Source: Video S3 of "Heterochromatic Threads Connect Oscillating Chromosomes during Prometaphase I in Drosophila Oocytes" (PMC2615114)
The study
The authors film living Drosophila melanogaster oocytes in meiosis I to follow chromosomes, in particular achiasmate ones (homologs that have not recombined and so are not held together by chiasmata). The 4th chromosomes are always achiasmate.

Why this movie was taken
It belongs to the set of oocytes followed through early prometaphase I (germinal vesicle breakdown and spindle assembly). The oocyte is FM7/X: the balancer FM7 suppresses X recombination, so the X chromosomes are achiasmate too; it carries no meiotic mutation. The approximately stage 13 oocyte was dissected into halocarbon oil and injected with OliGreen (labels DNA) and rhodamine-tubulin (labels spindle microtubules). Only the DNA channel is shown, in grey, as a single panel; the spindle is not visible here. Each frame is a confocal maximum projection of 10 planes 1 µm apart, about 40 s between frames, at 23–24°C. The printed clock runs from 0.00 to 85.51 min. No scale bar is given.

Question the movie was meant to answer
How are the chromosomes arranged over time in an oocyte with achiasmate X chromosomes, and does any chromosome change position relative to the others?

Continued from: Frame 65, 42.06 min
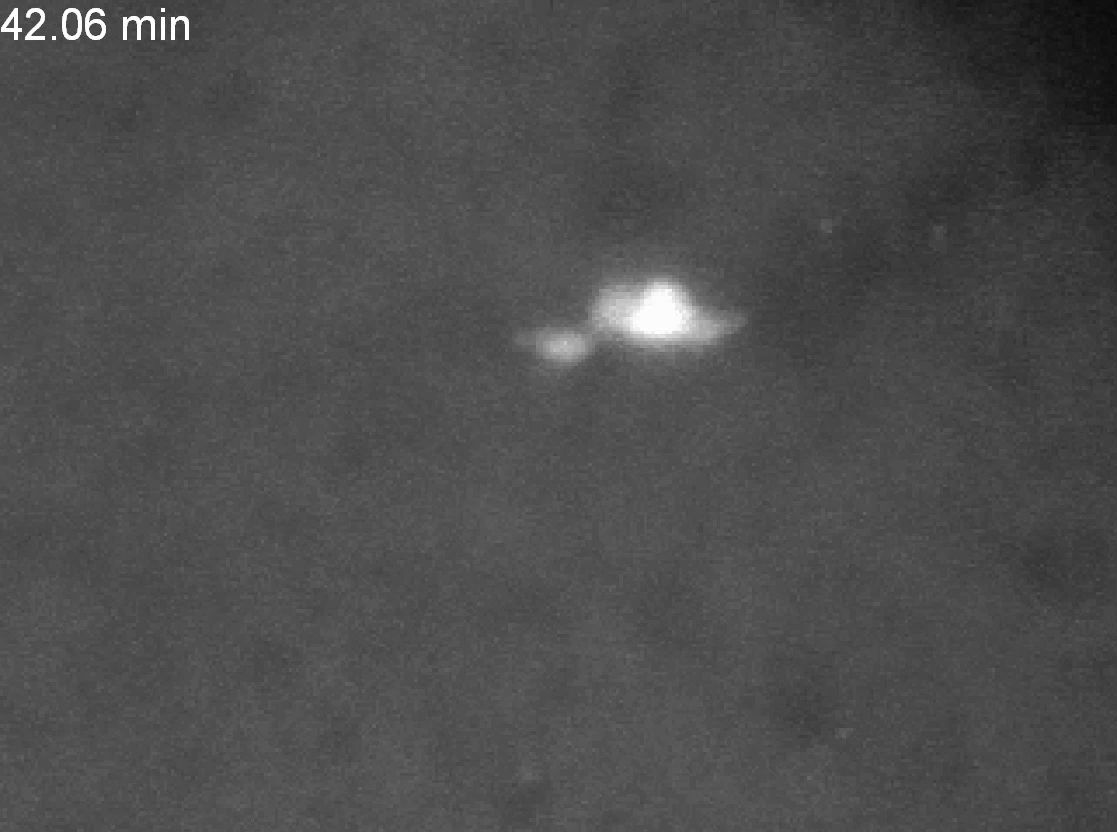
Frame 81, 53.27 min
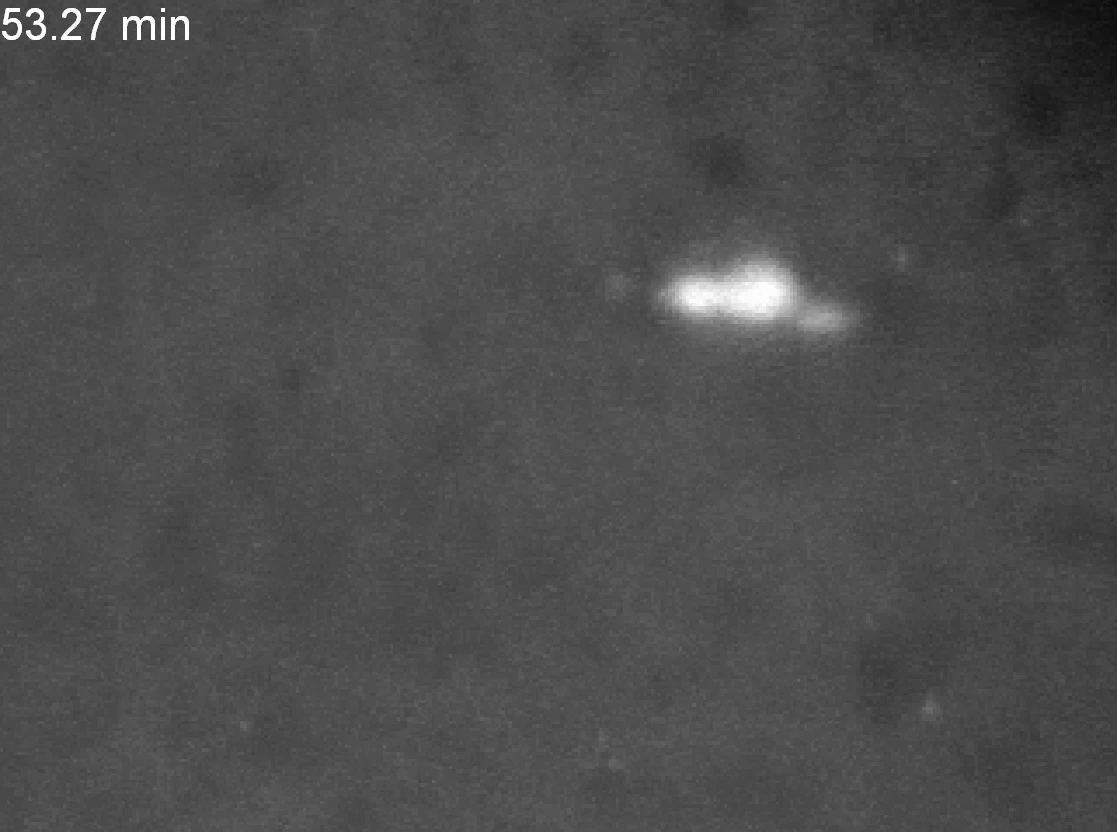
The probable X-FM7 pair keeps oscillating on the spindle, and its two members now move partly independently. The interior X body draws back against the autosomes by about 45.6 min, and both bodies are pulled in close by 47.7 min. They then spread until, at 51.2 min, a clear gap isolates the interior body. By 53.27 min that body has merged with the neighbouring autosomal lobe, which brightens as overlap would predict, while the cortexward body stays out on a thin link. Without a chiasma, each homolog probably responds to its own microtubule attachments and to opposing poleward and plateward forces, though overlap in depth could mimic the return.

A faint DNA dot lies poleward of the interior X. It stands clear of it from about 45.6 to 47 min, nearly touches it at 47.7 min, parts again at 48.4 to 49.1 min, sits at its tip as a wisp through about 52 min and is alone once more at 53.27 min. It is probably a 4th chromosome, which favours my earlier alternative that a 4th contributed to that body's taper; in the companion tubulin movie it lies on the spindle. Its changing gap to the X suggests that the two move separately. No matching partner is clear on the cortexward side. The whole group's shift is mostly drift.

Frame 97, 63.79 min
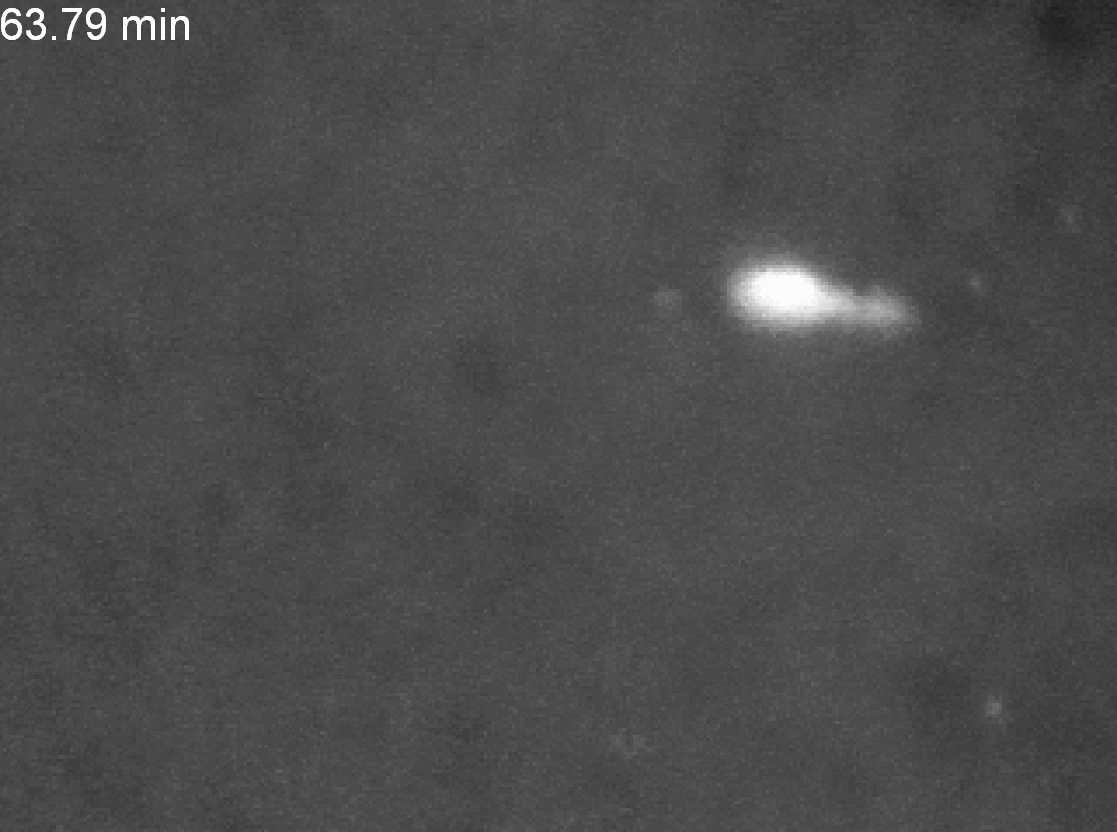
The probable X-FM7 pair is now strongly asymmetric: the interior X joins the autosomes while its partner keeps oscillating on the cortexward side. The cortexward body holds about 14% of the DNA signal, close to the share expected for one X. The interior X makes one more brief poleward excursion, drawn out as a thin taper at 56.8 min, but by 58.9 min it has pulled back. The central mass then becomes rounder and brighter by 62.4 min, as expected if X and autosomes overlap or pack together near the spindle equator. The cortexward X is clear of the mass at 54.7 to 56 min, touches it at 56.8 min, is separated by its clearest gap at 57.5 to 58.2 min, and at 63.79 min is joined by a tapered bridge, either stretched chromatin or blurred overlap. Tilting is a poor explanation for the asymmetry, since it should foreshorten both sides.

The probable 4th remains poleward on the interior side. A second faint speck persists near the cortexward end, but it is unlikely to be the other 4th: the companion tubulin movie shows it outside the spindle, beside a cluster of cytoplasmic inclusions. The partner 4th therefore remains unidentified; it may be hidden against the brighter chromosomes.

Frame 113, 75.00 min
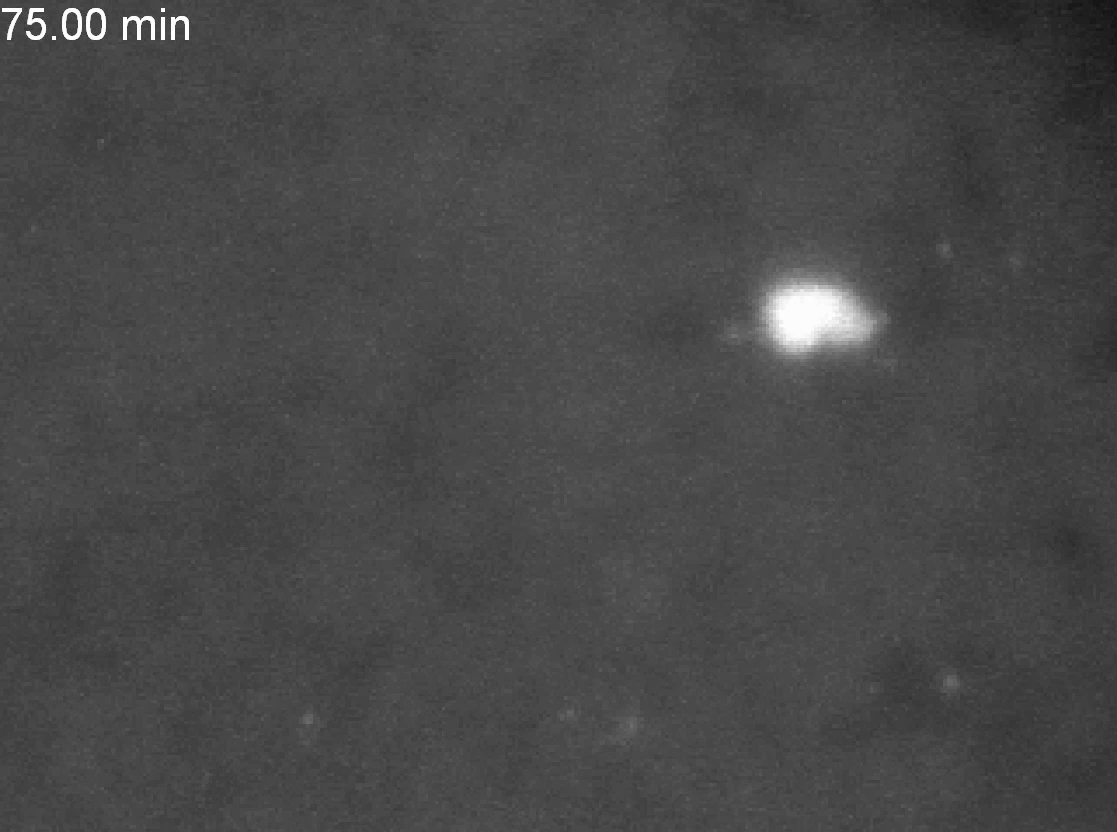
The two probable Xs now appear to come together on the same side of the autosomes and then return to them as a unit. Between about 66 and 67 min the cortexward body changes from a thin taper into a larger, rounder and brighter body. Its share of the DNA signal jumps from about 14% to about 24%, roughly what both Xs would carry, while the central mass loses a similar amount and the total stays constant. The interior X, until then merged with the autosomes, has therefore probably crossed to its partner's side. DNA staining cannot exclude an autosomal contribution, and focus may alter brightness slightly. From other work, achiasmate homologs can lie on the same side of the plate and are linked by heterochromatic threads [PMC2631148]; no thread is resolved here.

At 69.39 min this body stands apart across a narrow, incomplete gap. It stretches toward the mass by about 71 min, has rejoined it by 71.49 min, and by 75.00 min is drawn in so that only a blunt point remains. A tether between the Xs would help explain their joint movement, though changed microtubule attachments could also reverse it. The spindle shortens much less than the DNA group in the companion tubulin movie, so tilting explains little of the compaction.

The probable interior 4th stays separate. It is nearly twice as bright from 67.3 to 71.5 min and then returns to its earlier level, either because a second 4th joins it or because it comes into better focus. The compact cluster may be a temporary pause between oscillations.

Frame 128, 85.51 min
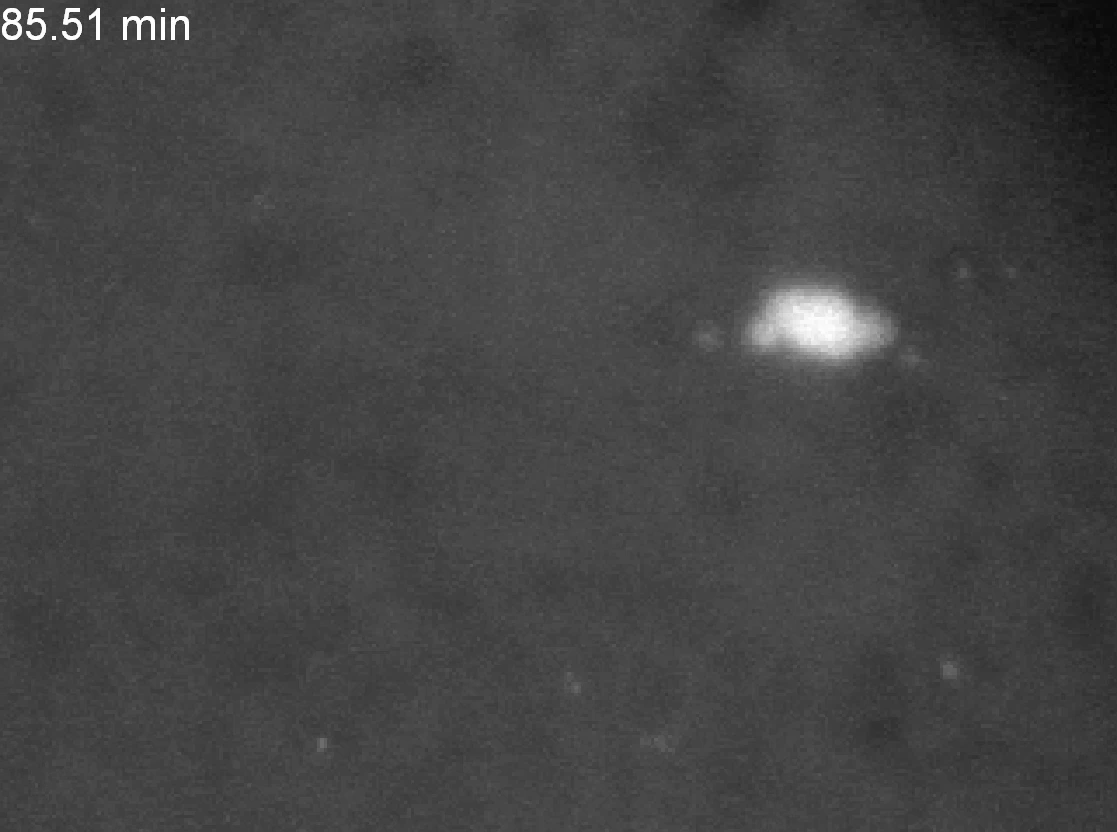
The chromosomes settle into a compact, nearly symmetric arrangement, with no return to the wide X-FM7 excursions. The cluster is still lopsided until about 78.5 min. A dimmer lobe then emerges on the interior side, clear by 80.6 min, opposite the persisting cortexward tip. Both lobes reach farthest at about 81.3 to 82.7 min and then draw back, so at 85.51 min they flank the bright autosomal mass with the cluster only about a fifth longer than at 75 min. The lobes are probably X and FM7, back on opposite sides and held close to the autosomes by balanced poleward and plateward forces. If so, one X has moved back across the equator within the mass, a step that is not resolved; autosomal arms could look similar.

The probable interior 4th lies on the spindle, nearly touches the interior lobe at 82.7 min, and ends beyond it across a clear gap. A faint dot now lies just beyond the cortexward tip. It sits at the edge of the spindle, so it is only a tentative partner.

From other work, achiasmate chromosomes move in to join the others before metaphase I arrest [PMC7202005]. With a 4th still out, this oocyte is probably in late prometaphase, close to that arrest. No anaphase separation occurs by the movie's end, as expected of an oocyte that waits at metaphase I for activation.

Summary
The oocyte leaves prophase I arrest with its chromosomes packed into one karyosome inside the germinal vesicle. Nuclear breakdown is already under way at the start and is complete by about 6 min, as cytoplasm mixes into the nuclear space. This movie shows only DNA, but a companion movie of the same oocyte shows tubulin: microtubule bundles appear beside the karyosome at about 8 min, and the spindle gains two focused poles by about 24.5 min, without centrosomes. The karyosome opens into linked lobes (8–13 min), stretches along the forming axis (21–24.5 min) and is reshaped until about 29 min, but nothing leaves it.

From about 30 min one lobe splits, and by 36.45 min its halves flank the main mass. These are probably X and FM7, which lack a chiasma to resist poleward pull, while chiasmate autosomes stay between them under tension; each body carries about one seventh of the DNA signal, as an X should. The two move out and back, partly independently, and from about 53 min the interior one mostly rests against the autosomes. At about 66–67 min the cortexward body nearly doubles its DNA, so both Xs are probably together on that side. They return as a unit, giving a compact cluster by 75 min. At 85.51 min it carries a short lobe on each side, with a probable 4th beyond one end. Anaphase does not occur.

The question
Yes: chromosomes change position relative to one another. They begin as one mass, then a probable X-FM7 pair takes up positions on opposite sides of the autosomes (36.45 min). At 51.2 min the interior body is isolated, and at 53.27 min it has rejoined the autosomes while its partner stays out. By 67 min both Xs are probably on the cortexward side, and by 75 min nearly all the DNA is together.

The movie answers the question partly. Repositioning and final congression are clear, and the spindle in the companion movie changes length too little for tilting to explain the main movements. Identity is inferred from DNA share, position and genotype. One 4th is probable; its partner is not reliably seen, because the persistent cortexward speck lies outside the spindle.

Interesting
1. The probable Xs are not fixed on opposite sides: after oscillating apart, they seem to share the cortexward half for several minutes (about 66–71 min), while the central mass loses a matching amount of DNA. By the end they may be on opposite sides again. This would let the pair retry its orientation. Moderate confidence. Track X- and FM7-specific probes or tagged centromeres in 3D with tubulin.

2. The double-sized cortexward body nearly separates and then rejoins the autosomes within about 2 min (69.39–71.49 min). Heterochromatic threads link achiasmate homologs in other work [PMC2631148] and could make the Xs move together, or microtubule attachments may have changed; no thread is resolved. Low confidence in mechanism. Look for heterochromatin at high resolution, and cut between the Xs when they lie apart with a laser: a tether predicts that they fail to reunite.

3. The interior probable 4th stays outside the cluster after the Xs congress. Dot chromosomes lie closer to the poles than other achiasmate chromosomes in other work [PMC7202005]; smaller chromosomes may feel weaker plateward force from chromosome-arm motors such as the kinesin NOD. Fairly confident of the position, low on the cause. Mark 4th centromeres, reduce NOD, or compare X fragments of different sizes.

